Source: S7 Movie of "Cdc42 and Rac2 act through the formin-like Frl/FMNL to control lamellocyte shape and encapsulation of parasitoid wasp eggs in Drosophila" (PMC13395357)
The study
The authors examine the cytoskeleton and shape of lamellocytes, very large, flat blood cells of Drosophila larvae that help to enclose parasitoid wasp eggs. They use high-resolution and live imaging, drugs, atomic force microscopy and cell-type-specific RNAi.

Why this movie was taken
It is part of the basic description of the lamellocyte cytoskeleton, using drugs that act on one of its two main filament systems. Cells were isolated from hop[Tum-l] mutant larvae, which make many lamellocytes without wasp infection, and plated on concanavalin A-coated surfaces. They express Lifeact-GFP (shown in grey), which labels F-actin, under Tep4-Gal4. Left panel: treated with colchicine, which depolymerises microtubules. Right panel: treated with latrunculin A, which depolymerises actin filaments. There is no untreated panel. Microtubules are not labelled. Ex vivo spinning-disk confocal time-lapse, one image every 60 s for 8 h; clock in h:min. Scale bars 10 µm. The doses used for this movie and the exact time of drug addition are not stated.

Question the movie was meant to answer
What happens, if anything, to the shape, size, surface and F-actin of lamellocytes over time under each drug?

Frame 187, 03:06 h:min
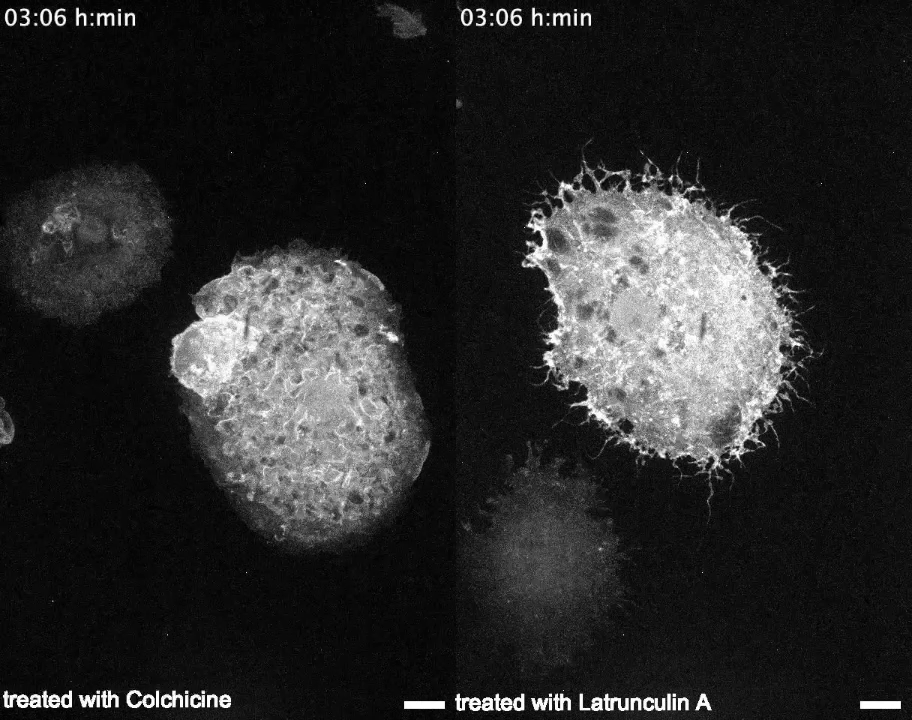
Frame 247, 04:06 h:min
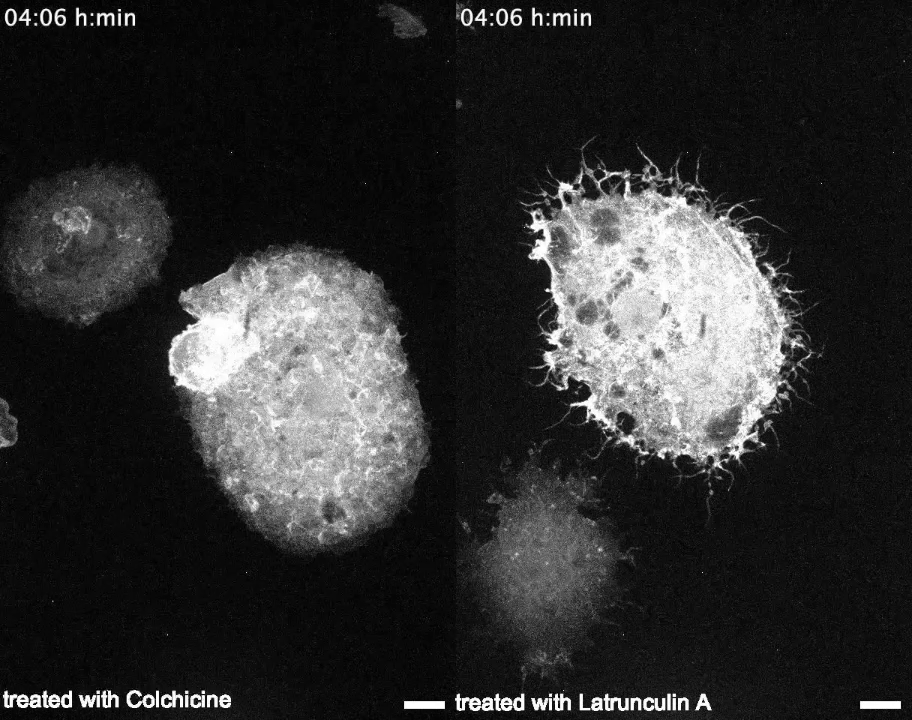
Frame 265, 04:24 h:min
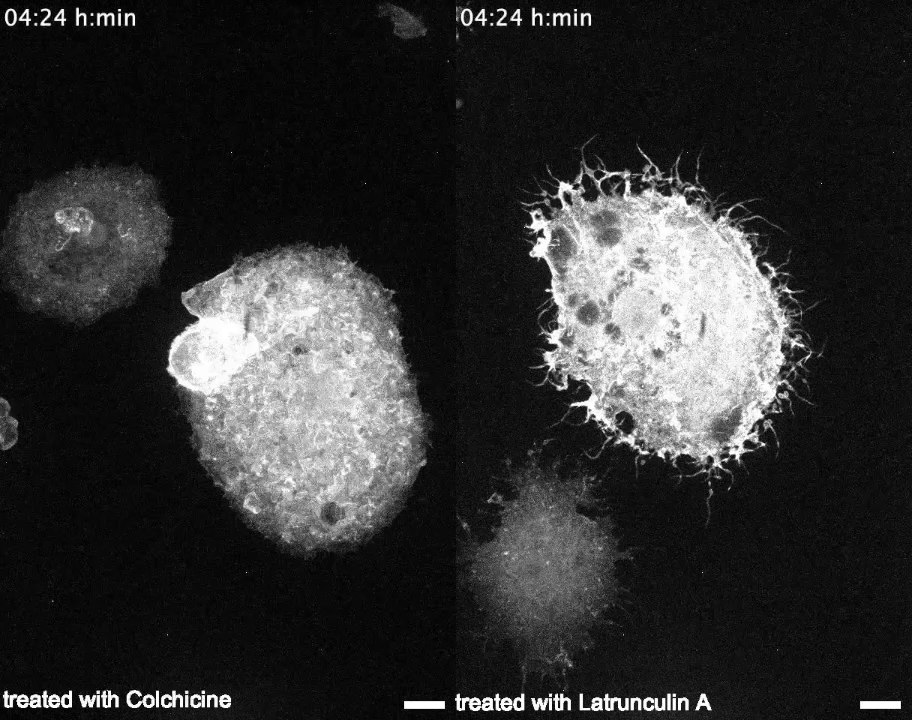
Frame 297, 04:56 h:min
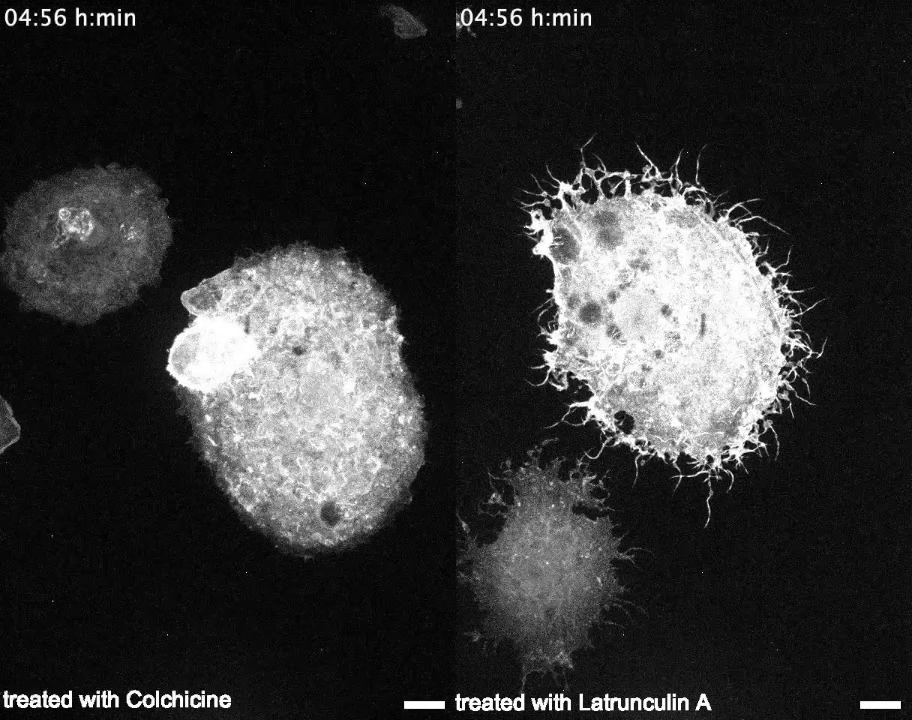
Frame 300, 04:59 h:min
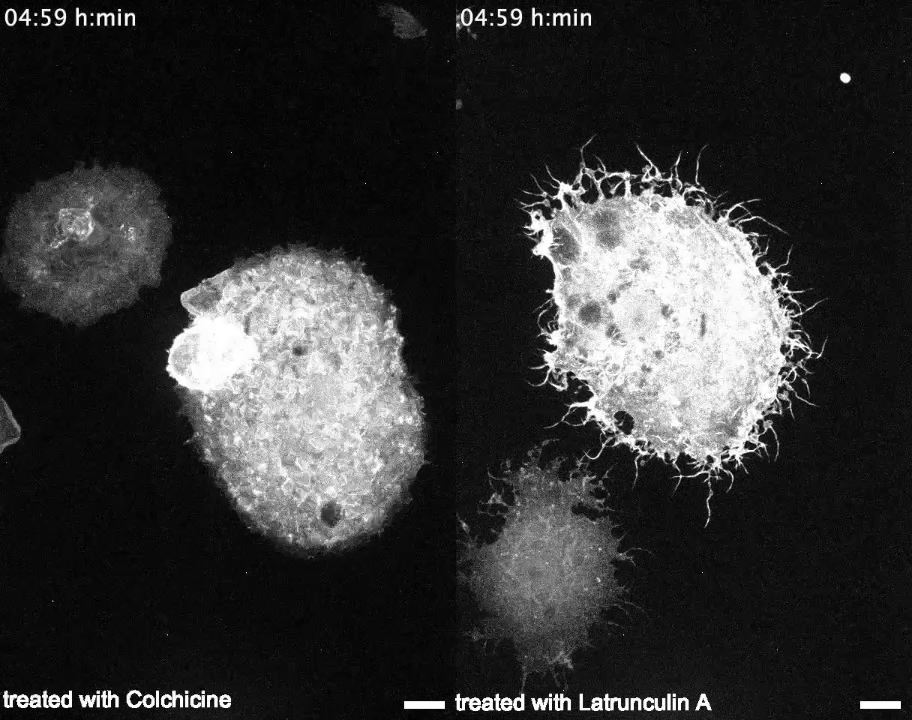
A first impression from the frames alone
A brief train of cell-wide F-actin bursts after hours of quieter ruffling. Seen: compact and ring-like F-actin patches light up across most of the cell at about 03:52, 03:58, 04:02 and again near 04:09, each fading within minutes, with the footprint fixed. The neighbour does not pulse with them, which argues against a focus shift. Known: in other cells, excitable actin waves, calcium transients, and GEF-H1/Rho release after microtubule loss can give pulsed cortical actin. Inference: the whole cortex may briefly become synchronously excitable. It happens once in 8 h and in one cell, so a link to colchicine is unproven. Illumination alone would not make patches of this shape.

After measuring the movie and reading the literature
Three brief widespread actin bursts in one lamellocyte
In one of two colchicine-treated fly blood cells filmed, many small actin patches lit up almost together around the cell in three pulses within about 18 minutes, once in eight hours; whether the drug caused this, and how, is untested.

Untested first: nothing here can show that colchicine, microtubules, Rho or calcium caused this. It is one train in one cell, 1 of 2 colchicine-treated cells, with no calcium, Rho or membrane reporter and one image a minute.

Lamellocytes are large flat blood cells with ridges, circular ruffles and actin rings on their upper surface. In this cell these change gradually for almost four hours. Between 03:51 and 04:11 compact actin patches appear at many separate sites, fade, and do so again; several become rings or ridges. The share of suddenly brightened pixels rises from a median of 0.125% to 1.87%, 1.85% and 1.15% at 03:53, 03:58 and 04:09.

They do rise together. Of 12 sectors around the cell, 11, 9-10 and 6 pass their own 90th percentile in the three bursts; when sectors are shifted in time independently, the movie maximum exceeds 7 in about one in a thousand trials. Bursts one and two are therefore beyond chance and burst three is marginal.

Several results narrow the first reading. The patches are sparse, and a tile measure of spread is largely negative. The footprint swells about 3.5%. The neighbour's silence is weak evidence because it is dim and noisy; that it does not move is firmer. A cluster at 01:18-01:25 scores above burst three, in unstable illumination and without compact patches by eye, so "once in 8 h" holds for the compact-patch train only.

In untreated S3, four cell regions show similar rings but no train. The raw measure peaks as high there, during movement and spreading, which would hide a weak train.

The best reading is a short synchronous surge of ordinary ruffle or ring activity with an unknown trigger (about 60%). Protrusion of the margin argues against contraction by Rho; peripheral patches differ from the perinuclear calcium-mediated reset. A local z movement of this one cell remains possible (about 10%).

The paper uses this movie for shrinkage and crinkling; Figs 1-3 show rings, ruffles and fixed-cell drug measures, with no bursts. The reviewer files gave no text. The nearest known result is synchronised actin foci in Dictyostelium after Gβ loss. What is left as new is a single short train in a lamellocyte: a real event, a new case of a known kind, of modest interest.

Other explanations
These are partly triggers of the best reading, so they do not sum with it.
1. Rho/GEF-H1 (RhoGEF2) pulses after microtubule loss, about 10%. For: GEF-H1 release on microtubule loss is established (abstracts). Against: once, about 4 h in; area rises; 1 of 2 cells. Untested: Rho sensor, knockdown.
2. Calcium transients as trigger, about 15%. For: near-simultaneity and recovery in minutes. Against: the calcium-mediated actin reset gives ER/perinuclear actin with loss of cortical actin; here patches are peripheral. Untested: calcium reporter.
3. Response to the attached bright body or to a new hole near the lower margin, about 10%. For: the hole opens at about frames 231-233 beside early patches; the attached body brightens 199 to 214 over frames 231-237. Against: no spread from either place in first-on maps, though 60 s sampling would miss a fast wave.
4. Local z movement of this one cell's surface, about 10%. For: mean brightness steps up 4% and contrast changes in this cell only. Against: patches change shape into rings and appear and fade three times; neighbour stays still. No z-stack to exclude it.
5. Illumination, compression or display artefact, <3%: background flat, patches have shape.
6. Onset of decline, about 10%. For: event share falls from 0.27% to 0.08% afterwards. Against: brightness rises and contrast flattens throughout, persistence barely changes (0.83 to 0.86), cell intact at 8 h.

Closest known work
Nearest opened: PMC4758609, Dictyostelium: preexisting weakly coupled actin foci become globally synchronised after acute Gβ sequestration. Same: many local foci firing together. Differs: organism, sustained oscillation, known perturbation. What is left as new: the first described instance (in what I searched) of a short synchronous train in a lamellocyte.
PMC13395357 (opened): same cells, rings and ruffles; no synchronous burst.
PMC5481797 (opened): circular dorsal ruffles as actin fronts; growth factor modelled as simultaneous perturbation of the whole domain. Differs: cell type, known stimulus.
PMC5140269 (opened): calcium-mediated actin reset, reversed in minutes, not blocked by nocodazole. Differs: perinuclear actin, cortical loss.
PMC10659369 (abstract only): RhoGEF/RhoGAP changes and actomyosin waves in Drosophila egg chambers.
PMC8042924 (abstract only): photoactivated Rac1 makes dorsal ruffles.
Nothing found on synchronous bursts in lamellocytes or on colchicine causing them.

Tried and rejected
Plain intensity threshold: flags glitches at 264 and 298-299 and one bright spot at 71-74; replaced by local contrast. Large S3 peaks in that measure (up to 2.02%, higher than the bursts) inspected: movement, spreading, a passing particle and continuous ring turnover; patch counts there stay low. Tile test of cell-wide spread: largely negative; sector test with a shift null: positive for bursts one and two. Wave from one origin: none resolved at 60 s. Transfer from the attached body: adjacent region rises gradually. Latrunculin peak at frame 179 (2.03%): a single-frame spike, not a train, not inspected by eye.

